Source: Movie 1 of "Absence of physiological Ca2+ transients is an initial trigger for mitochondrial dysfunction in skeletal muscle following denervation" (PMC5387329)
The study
The authors cut the sciatic nerve in one hind limb of adult mice, do a sham operation on the other, and isolate single fibres of a foot muscle (flexor digitorum brevis) 24 h later. They use live imaging to ask how mitochondria respond early to loss of innervation, and whether calcium signals play a part.

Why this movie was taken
It is the denervated example in the basic comparison of denervated and sham fibres. The living fibre comes from a transgenic mouse expressing mt-cpYFP, a sensor targeted to mitochondria (green). Transient rises in its fluorescence, called mitoflashes, are read as ROS-related mitochondrial metabolic activity; how much they reflect ROS or pH is debated. Single panel, confocal, 40x water objective, room temperature, 100 images at 1 s per frame. The sensor was excited alternately at 405 and 488 nm; which excitation is displayed is not stated. No scale bar is given.

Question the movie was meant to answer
What mitoflash activity, if any, occurs in a muscle fibre 24 h after denervation, and where, how large and how often?

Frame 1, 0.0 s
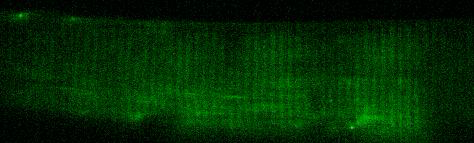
This is a single living muscle fibre, a multinucleate cell whose mitochondria supply ATP to its contractile myofibrils and have been without nerve input for 24 h. In mammalian fibres, mitochondria typically sit in pairs beside each Z-line, with others running in rows between myofibrils or clustering under the surface membrane, often near nuclei. The mt-cpYFP signal fits this layout: fine cross-striations repeat along the fibre, a few streaks run lengthwise, and brighter patches lie along its margins, probably subsarcolemmal clusters. The regular striations suggest that the sarcomere lattice is still ordered a day after nerve section.

Normally, motor nerve impulses trigger calcium release, and calcium drives contraction and stimulates mitochondrial respiration. Denervation removes that drive, and the experiment asks whether mitochondria respond early with mitoflashes, brief rises in matrix sensor signal in single mitochondria or connected groups, reflecting respiratory activity with debated contributions from superoxide and matrix alkalinization.

The network is not evenly dim: striations around the brightest marginal patch and in the middle of the fibre are two to three times brighter than those toward the end far from that patch. These regions could hold denser or better-focused mitochondria, or mitochondria already partly active; the compact marginal spots could also be autofluorescent. One frame cannot separate these. Only a local rise or decay will identify a flash.

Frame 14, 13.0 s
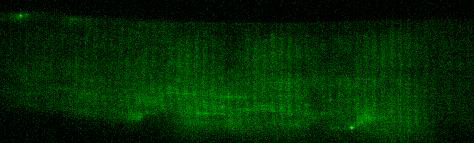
A local group of mitochondria brightens briefly during these 13 s, a small, low-amplitude mitoflash-like event. At 9 s, mt-cpYFP rises by about a quarter within 1 s in the outer cross-striations beside the bright marginal patch, and by roughly an eighth in the patch itself, in only one half of the fibre's width. The signal holds for about 3 s and starts to fall at 12 s.

By 13 s this region is below its starting level, so its mitochondria were probably already partly active at 0 s. The mid-fibre striations behave separately: they climb slowly by about a fifth over the first 6–8 s, then ease back. The far end stays flat, the margins do not move and the compact points keep their places and sharpness, so a general focus change or bleaching is an unlikely cause.

Different segments therefore change at different times, which suggests that local respiration, with matrix pH, superoxide or both, is set region by region. The activity is weak, and denervation has not put the whole network into one synchronous state. The compact points are probably stable or autofluorescent material rather than flashes.

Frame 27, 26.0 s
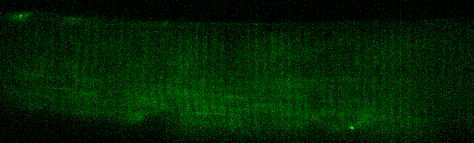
Two groups of mitochondria are returning toward rest, and no new flash begins until at least 24 s. The mt-cpYFP signal in the segment around the marginal patch keeps falling and by 23–24 s is about half its level at 0 s; the mid-fibre striations also decline, by about a quarter over these 13 s and more slowly. The striations at the far end hardly change.

This regional pattern does not fit general bleaching or a whole-fibre focus change: the striations keep most of their relative contrast, the outline stays put and the compact point beside the patch keeps its brightness. The likelier reading is the slow end of raised activity in these two regions, with matrix pH, superoxide or both falling as respiration settles; the displayed excitation alone cannot say which. Local bleaching of brighter regions could add a little.

In resting muscle, mitoflashes are sporadic, so a lull is plausible even if denervation raises their frequency. In the last 2 s the patch segment stops falling and may be turning up again, but the change is still small.

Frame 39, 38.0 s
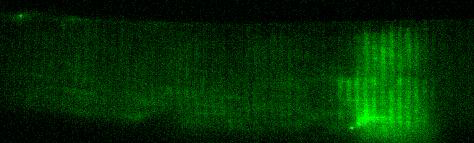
A large group of mitochondria now enters a mitoflash, after a slow build-up in the same segment. From about 26 s, mt-cpYFP there creeps up while mid-fibre keeps fading. At 37 s the half of the fibre's width containing the marginal patch rises sharply, and by 38 s the flash fills nearly the full width over about ten striations, at more than twice its level at 36 s. The rest stays dim, which excludes a general focus change. Decay has yet to be seen.

The signal follows the cross-striations and is strongest in the marginal patch, supporting its identity as dense subsarcolemmal mitochondria. The compact point beside it gains no more than its surroundings, so it is probably not responsive sensor. Such close firing suggests that these mitochondria are coupled or share a trigger, perhaps local calcium or ROS; the one-second lead of one half could be real spread or the order of the line scan. The stepped border may mark a break in network connectivity.

The slow foot followed by a fast rise suggests a local signal building to a threshold. Underneath, a brief permeability change or depolarization may have accelerated respiration, with matrix alkalinization, superoxide or both raising the signal. Denervation may favour such large events, but this fibre alone cannot show it.

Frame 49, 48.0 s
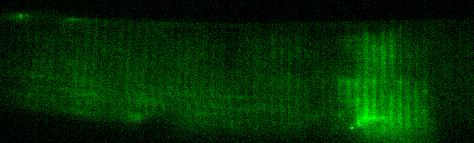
The flashing mitochondria are now recovering in order, from the outer end of their segment inward. The mt-cpYFP signal stays high for several seconds, and the outer striations in one half of the fibre's width brighten slightly further by 40–41 s. These then begin to fade at 42–43 s, and recovery passes along that half at roughly one striation per second, so the outermost are near baseline by 48 s while their inner neighbours remain bright. In the half containing the marginal patch, fading begins later, at about 46–47 s, again at the outer end. This local decay supports a true mitoflash.

The stepped border has held for 10 s, so recruitment during a line scan cannot explain it; it probably marks limited coupling between mitochondrial groups. A rapid shared onset with slow, ordered recovery suggests that a quick trigger starts the event and that local conditions, such as the end of transient permeability and the return of matrix pH or superoxide, decide when each part resets.

At 48 s a faint rise also appears across the fibre's other end, far from the flash, so the rest of the fibre is no longer entirely quiet. The subsarcolemmal cluster remains brightest, perhaps from mitochondrial density as much as stronger activity.

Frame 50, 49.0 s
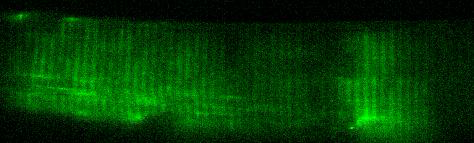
A second, much larger group of mitochondria has probably begun a mitoflash in the other half of the fibre's length. Within 1 s, mt-cpYFP rises across the cross-striations, lengthwise rows and margin there, building on the faint rise of the previous second, with no visible shortening or displacement. The rise is nearly full at the far end and weakens step by step toward the middle. A quiet stretch separates this group from the first flash, so a continuous wave from that flash is unlikely, although spread faster than the frame interval would be missed. A diffuse trigger, such as a local calcium or ROS signal, might have recruited many mitochondria together, raising respiration and matrix pH or superoxide.

The first group continues to recover: its striations dim, leaving the subsarcolemmal cluster strongest. Opposite changes at the two ends could also come from a focal tilt, and the new brightening has graded edges. However, a signal that doubles in one second over so much fibre, while the outline holds its place and the compact point beside the first group hardly changes, favours real activity. Its decay will be the test.

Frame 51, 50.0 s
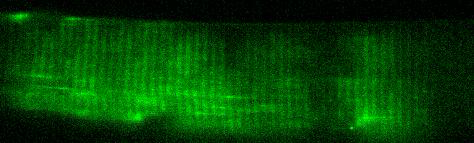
The second mitoflash is still spreading: mitochondria in the middle of the fibre now brighten strongly, while those at the far end have almost reached their peak, and the active area reaches into much of the quiet stretch toward the first group. Signal strengthens across striations and lengthwise rows that stay in register, so the fibre has not contracted. The response grades from nearly full in the middle to weak nearest the first group. The abrupt edge in one half of the fibre's width lies at a patch that has been dim since the start, so it probably marks fewer in-focus mitochondria there rather than a stop. Focal tilt is less likely now, because the rise moves along the fibre instead of staying at one end.

The extension could be spread through coupled mitochondria, or a shared trigger acting later or more weakly there; faint signal at 49 s prevents a choice. A narrow gap still separates the two groups, perhaps marking weak coupling. The first group's subsarcolemmal cluster dims further, so one group recovers while another activates. A compact marginal point at the active end also brightens, so it may contain responsive mitochondria rather than purely autofluorescent material.

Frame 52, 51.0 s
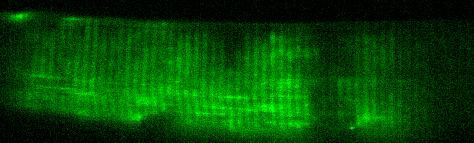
The mitochondria nearest the first flash now join the second one at full strength. They brighten sharply within 1 s across a segment roughly ten striations long, along lengthwise rows and margin as well as the striations, to about three times their earlier level. The faint signal there at 50 s was therefore the start of late recruitment, which makes a lasting weak response less likely. The part that fired first has stopped rising and dims slightly, perhaps an early decay.

This order, moving toward the first group, suggests a trigger passing between mitochondria, such as local calcium, ROS or depolarization. Recruitment crossed the middle gradually, at roughly five to eight striations per second, and then took this last segment almost at once. The dim patch in one half of the fibre's width rises in step with its surroundings, so it does not break the spread. Delayed independent firing could give the same order.

Recruitment stops sharply at a gap three or four striations wide, and the first group keeps fading without reigniting. The gap's resting signal was close to that of its quiet neighbours, so it probably holds mitochondria that do not fire. That fits weak coupling, perhaps with a refractory state in the first group. The opposite changes within one fibre, with its striations in register, further weaken focal tilt.

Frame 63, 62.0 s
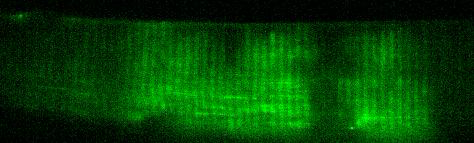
The first mitochondrial group finishes its flash and then fires again, while the second group recovers piece by piece. The first group's striations and subsarcolemmal cluster fall close to baseline by 55 s, completing a mitoflash of about 17 s. At 56 s the half of the fibre's width containing the cluster re-brightens, and by 58 s the other half has joined; both stay bright at 62 s. The same stepped outline returns, so it probably marks a lasting division of the network, and any refractory state I suggested at 51 s must be brief.

The second group decays first at its far end, where it fired first, and recovery then advances toward the first group. The last-recruited mitochondria are still bright after 11 s, whereas the far end had largely faded within about 6 s, so local resetting matters as well as firing order. The dim gap still holds. Re-firing could reflect a signal crossing it or an independent local trigger, perhaps calcium or ROS.

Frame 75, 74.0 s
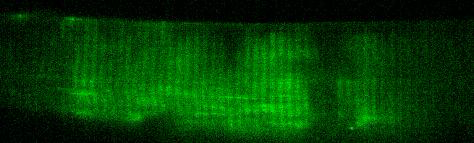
The second group's far end fires again while the first group's repeat flash dies away. Recovery there continues until about 64 s; then the far-end mitochondria rise faintly at 66 s and strongly by 68 s, along lengthwise rows and striations. The new event fills the stretch that had recovered and adds no step where mitochondria were still active. The outermost part is dark again by 74 s, while the striations just inside it stay bright.

The outermost mitochondria thus switch off within about 6 s, much as they did the first time, and the first group's repeat flash again lasts roughly 18 s, fading from its outer end inward. Similar durations on repetition suggest that each region has its own reset time, perhaps set by local pH, ROS or calcium handling. Firing only where recovery has occurred suggests that mitochondria must reset before they can respond again.

Mitochondria beside the gap remain bright 23 s after firing. Their signal declines smoothly, with no step when the far end fires, which favours one prolonged event over unresolved re-firing. The gap itself stays quiet. Repeated recovery argues against irreversible depolarization or injury in the regions that reset.

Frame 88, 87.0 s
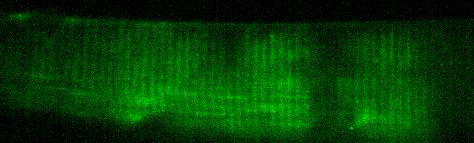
The first mitochondrial group fires a third time, while recovery of the second group's far end moves inward. The first group's outer striations are near baseline at 76 s, rise at 77–78 s, and by 80 s are active across the fibre. This event builds over about 3 s and is weaker than the first two. In the half of the fibre's width without the subsarcolemmal cluster, the outer striations already fade from about 85 s, while the other half is still bright at 87 s. The inner striations had not fully faded before 77 s, so re-firing does not need the whole group to reset.

The group's onsets, near 38, 56 and 78 s, are now roughly 20 s apart. Such recurrence suggests a repeating cycle of activation and reset, probably involving respiration, matrix pH, ROS or local calcium, though three large events cannot establish a rhythm.

In the second group, the striations still bright at 74 s fade by 78 s, while mitochondria beside the gap decline smoothly and remain bright 36 s after firing, more like sustained activity than a brief flash. At the far end, signal creeps up by 87 s, perhaps starting another event. The gap still stays quiet, so a signal crossing it remains unproven.

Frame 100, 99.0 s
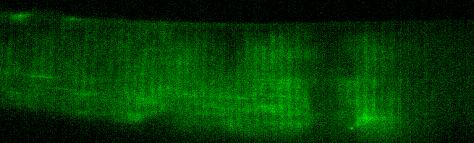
The first mitochondrial group is ending its third flash from its outer end inward, as it did before, but the two halves of the fibre's width do not end together. In one half the outer striations are largely faded by about 90 s; in the half containing the subsarcolemmal cluster they stay bright until 91–93 s and near baseline by 99 s. Meanwhile the inner striations and cluster brighten again by up to a fifth between 88 and 93 s before declining, so part of the group reactivates while its outer part resets. This supports region-specific control, perhaps through local pH, ROS or calcium handling.

In the second group, the far end fires a third time at 88–89 s, after onsets near 49 and 67 s, a spacing close to the first group's. The rise is weaker than before and again fills the stretch that had recovered. Mitochondria beside the gap dim smoothly and keep about half of their rise 48 s after firing, which supports one sustained event. The gap stays quiet.

This denervated fibre thus shows large, regional, recurrent mitoflashes after a weakly active start, without visible contraction. The sham comparison must show whether denervation causes them, and calcium needs separate measurement.

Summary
Mitochondria supply a muscle fibre's ATP, and nerve-driven calcium release normally helps match their respiration to contraction. In this fibre, 24 h after denervation, regional groups fired together or in quick sequence and recovered region by region.

The start was weakly active. The later first-flash territory and mid-fibre were already raised at 0 s; part of that territory brightened briefly at 9–12 s, and both regions then fell until about 24–36 s while the far end stayed flat.

The first group crept up from 26 s, fired at 37–38 s and again at 56 and 77–78 s, with events lasting roughly 17–20 s. The second group fired at 49–51 s, with recruitment advancing toward the first. Its far end faded within about 6 s and fired again at 66–68 s and 88–89 s, each time in the stretch that had recovered. Mitochondria beside the quiet gap stayed raised to 99 s, declining smoothly. Position and striations stayed in register, so activity came without visible contraction. Shared triggers and local resetting are probable; their molecules are unknown.

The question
The movie answers this partly. For this fibre, it clearly shows large, recurrent mitoflash-like activity (38, 51, 67 and 88 s). The first group spans about a fifth of the visible length, some ten striations, and most of the width; the second eventually covers about three-fifths of the length. Both include striations, lengthwise rows and subsarcolemmal mitochondria.

Six large regional onsets occur between 37 and 89 s, after one small event at 9 s. Displayed signal rises about two- to threefold over each region's quiet level in the first events; the first group's repeats reach roughly 80–85% and 60–70% of its first rise. True amplitude and area need raw intensities and a scale.

The paper's sham recording shows mainly one small patch, about 6% of the fibre, starting near 59 s and still raised at the end. Activity here is clearly larger and recurrent, but one fibre of each kind cannot prove that denervation causes this, nor separate ROS from pH.

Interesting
1. Flash territories keep their stepped borders and quiet gap (38, 62 s). They may be electrically or chemically separate mitochondrial networks. I am fairly sure the borders recur, less sure why. The gap's resting signal is close to its neighbours', so it probably holds mitochondria that do not fire. In normal mouse fibres, flashing units with sharp, stable limits fire repeatedly beside quiet ones, but were far smaller, up to 18 µm² (PMC2946926), and local depolarization spreads less than 50 µm (PMC4178183). TMRM with local photo-depolarization, z-stacks and electron microscopy of the same fibre would test this.

2. Both groups fire about every 18–22 s, alternating roughly 7–11 s apart, and recovery moves inward from the outer ends at about one striation per second. This suggests local cycles of activation and reset, perhaps linked. Confidence is moderate for recurrence, low for a true rhythm or link. Longer recordings with matrix pH and membrane-potential sensors would help. Repeated laser exposure could also drive flashing; earlier work with another sensor in normal fibres found no effect of laser intensity (PMC2946926), but dose and frame interval should be varied here in denervated and sham fibres.

3. Recruitment in the second group crosses the middle at roughly five to eight striations per second over 49–51 s but stops at the gap. Local calcium or ROS may pass between mitochondria, or delays may only mimic spread. Confidence is moderate that the order is real, low for the mechanism. Faster imaging with a calcium indicator, calcium buffering and mitochondrial antioxidants could separate these.

